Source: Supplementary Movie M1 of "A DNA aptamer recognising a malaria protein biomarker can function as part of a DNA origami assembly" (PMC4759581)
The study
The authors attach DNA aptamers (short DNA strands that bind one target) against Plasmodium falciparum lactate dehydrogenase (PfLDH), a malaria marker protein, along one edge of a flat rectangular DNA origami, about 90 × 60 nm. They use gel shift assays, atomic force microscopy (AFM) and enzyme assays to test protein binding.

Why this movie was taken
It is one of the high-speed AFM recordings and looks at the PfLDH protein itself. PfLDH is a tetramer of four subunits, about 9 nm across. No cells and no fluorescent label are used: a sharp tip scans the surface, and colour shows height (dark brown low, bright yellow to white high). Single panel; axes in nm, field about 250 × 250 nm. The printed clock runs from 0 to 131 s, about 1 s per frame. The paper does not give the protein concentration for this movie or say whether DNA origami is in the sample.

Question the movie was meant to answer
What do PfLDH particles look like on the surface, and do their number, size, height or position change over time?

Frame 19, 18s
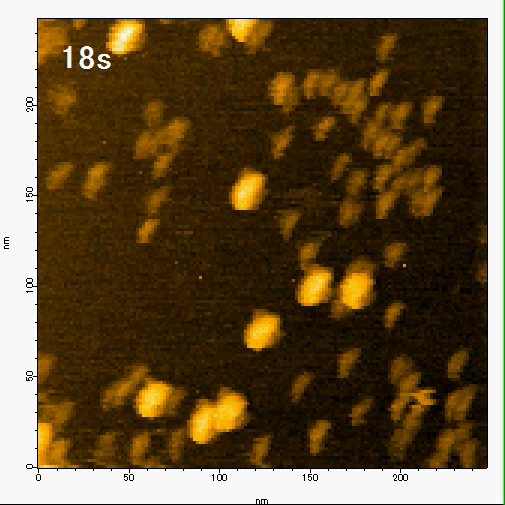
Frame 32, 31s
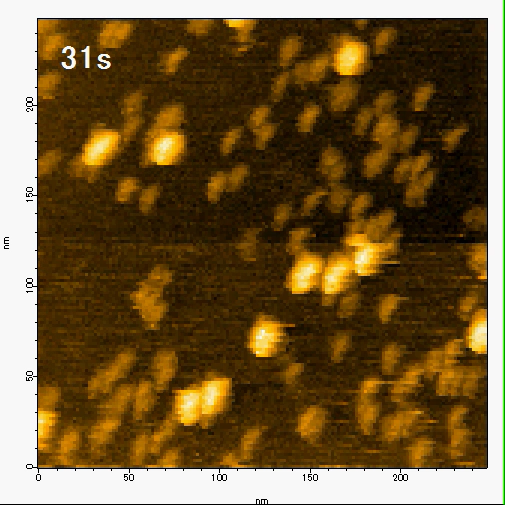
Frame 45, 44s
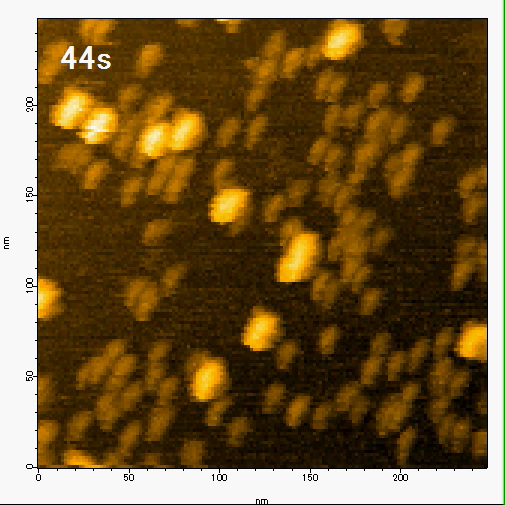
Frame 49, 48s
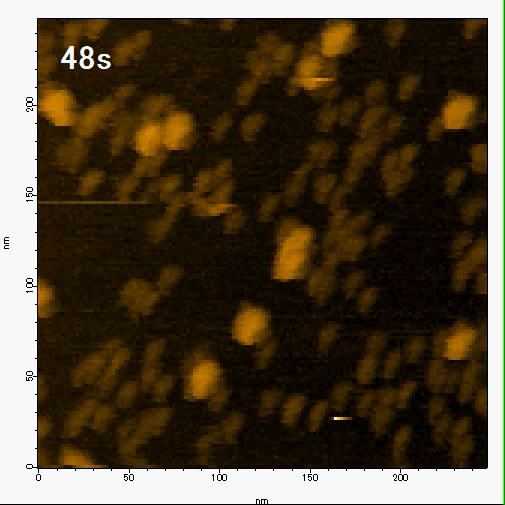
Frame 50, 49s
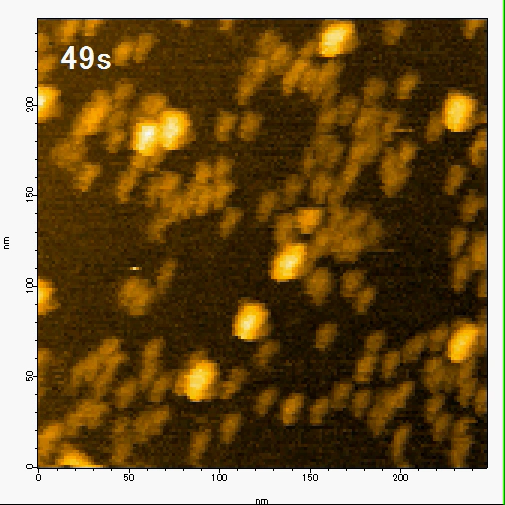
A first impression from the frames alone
A newly landed tall particle on bare ground becomes a wider low patch in place, then separates into lobes. Seen: the particle is whole at 23-25 s, cut short during the 26 s scan, a low patch by 27 s, and later several adjoining low pieces at the same place. The ground was nearly empty beforehand, so low protein hidden beneath a departing tall particle is an unlikely explanation. That rival remains open for most losses in crowded areas. Inference: this is among the best sites to test whether tall particles really convert into low protein, by conservation of volume.

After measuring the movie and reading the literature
One protein particle collapses into low pieces
A single tall malaria-enzyme particle lands on bare mica and about three seconds later, partway through one scan, becomes a low patch that resolves into about three pieces; the source paper already describes this movie as four-part enzymes falling apart into single subunits.

PfLDH is a four-subunit enzyme. Here it sits on bare mica under a fast-scanning tip. The finding concerns one tall particle that lands alone at the left, stays about three seconds and turns into a low patch.

What could not be shown comes first. Volume cannot prove that the particle became the patch: apparent volume fell to about half, and a blunt tip exaggerates tall objects more than low ones, so a simple model covers the measured ratio without deciding. Four subunits were not counted; three lobes is the usual maximum. And the patch was not wider at first: its footprint matched the particle's and grew clearly only around frames 37-39.

What is seen is still clear. The ground was empty for at least four frames, the particle was as tall as a lasting neighbour for three, and the next scan shows low rows above tall rows in the same place. One frame later only a patch at 0.42 of the tall height remained, while the neighbour kept its height, so display scaling is not the cause. The patch holds about 3.5-5 times the volume of an isolated low piece, with either background method. That fits four subunits, though two flattened dimers remain possible; the identity of the pieces is inferred.

The site is typical of this movie. Low protein increased at 20 of 26 clean losses of tall particles, and matched places showed no median change. Five changed little and one fell; one particle left nothing at all. In the other movies I found only one similar case, in M5, by eye.

The cause is untested. Eleven of 25 losses are cut partway through the particle, more than random timing predicts, and steady particles rarely look cut (2 of 131). But landings are also cut too often (5 of 25), and losses and landings do not differ significantly. A push from the tip is possible and known in another system; spontaneous breakup is also plausible, since a related LDH dissociates in solution at low pH and on dilution.

The paper already reports this. Its text cites this movie for tetramers dissociating into monomers, and the movie legend says the same. What is added is one measured example on clean ground and a count across the movie. That supports the authors' sentence as far as tall-to-low conversion goes, but not the monomer identity, so interest is low.

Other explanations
1. Tall particle left, exposing hidden low protein: about 2% here; ground bare in frames 20-23. More open at crowded sites.
2. Tall particle left and low pieces drifted in: about 8%; the low part is already in the upper half of the split frame and fills the site in the next. A late extra piece may come from nearby.
3. Flattening or unfolding without separation: about 10%; fits the height drop and early single patch; separate pieces from frame 42 argue against.
4. Two dimers: about 20%; two lobes are common early; total near four single low units argues against only if those units are monomers.
5. Tip-triggered breakage (a cause, compatible with the best explanation): about 40%. With a fixed rule, 11 of 25 losses are cut partway through the particle against 7.5% expected for random timing (p about 7e-7); false cuts in steady particles 2 of 131. Against: landings are also cut above expectation, 5 of 25 (p 0.04), and losses do not differ significantly from landings (Fisher p 0.13); some flagged cuts may be tall residues or neighbours. HS-AFM tips can break streptavidin-biotin bonds. No change of scan force to test it.
6. Display scaling or drift: under 2%; neighbour stays tall.

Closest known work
Nearest: PMC4759581, the source paper (opened by passages): same movie, same conclusion in words. Left over here: only event-level numbers and a movie-wide count, not a new phenomenon. PMC10823521 (opened by passages): nucleosomes falling apart stepwise on mica by HS-AFM, tracked by volume; different complex. PMC7496922 (opened by passages): HS-AFM tip breaks streptavidin-biotin; different system. PMC8799922 (opened by passages): human LDH-A tetramer dissociates in solution at low pH and on dilution; related enzyme, no AFM of it in the passages read. PMC5684232 (search result only): proteasome alpha7 double-ring disassembly by HS-AFM; not opened.

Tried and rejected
Volume conservation as proof: rejected, tip broadening alone spans 0.25-0.75. Palette knee at half scale: rejected by calibration. Hidden protein below: rejected at this site. "Wider" patch in the first seconds: not supported. Tip trigger as a shown cause: rejected, landings control not significantly different. My earlier by-eye count of cut losses was replaced by the fixed-rule test. Site values after frame 50 dropped: a new tall particle lies alongside and the reference fails.

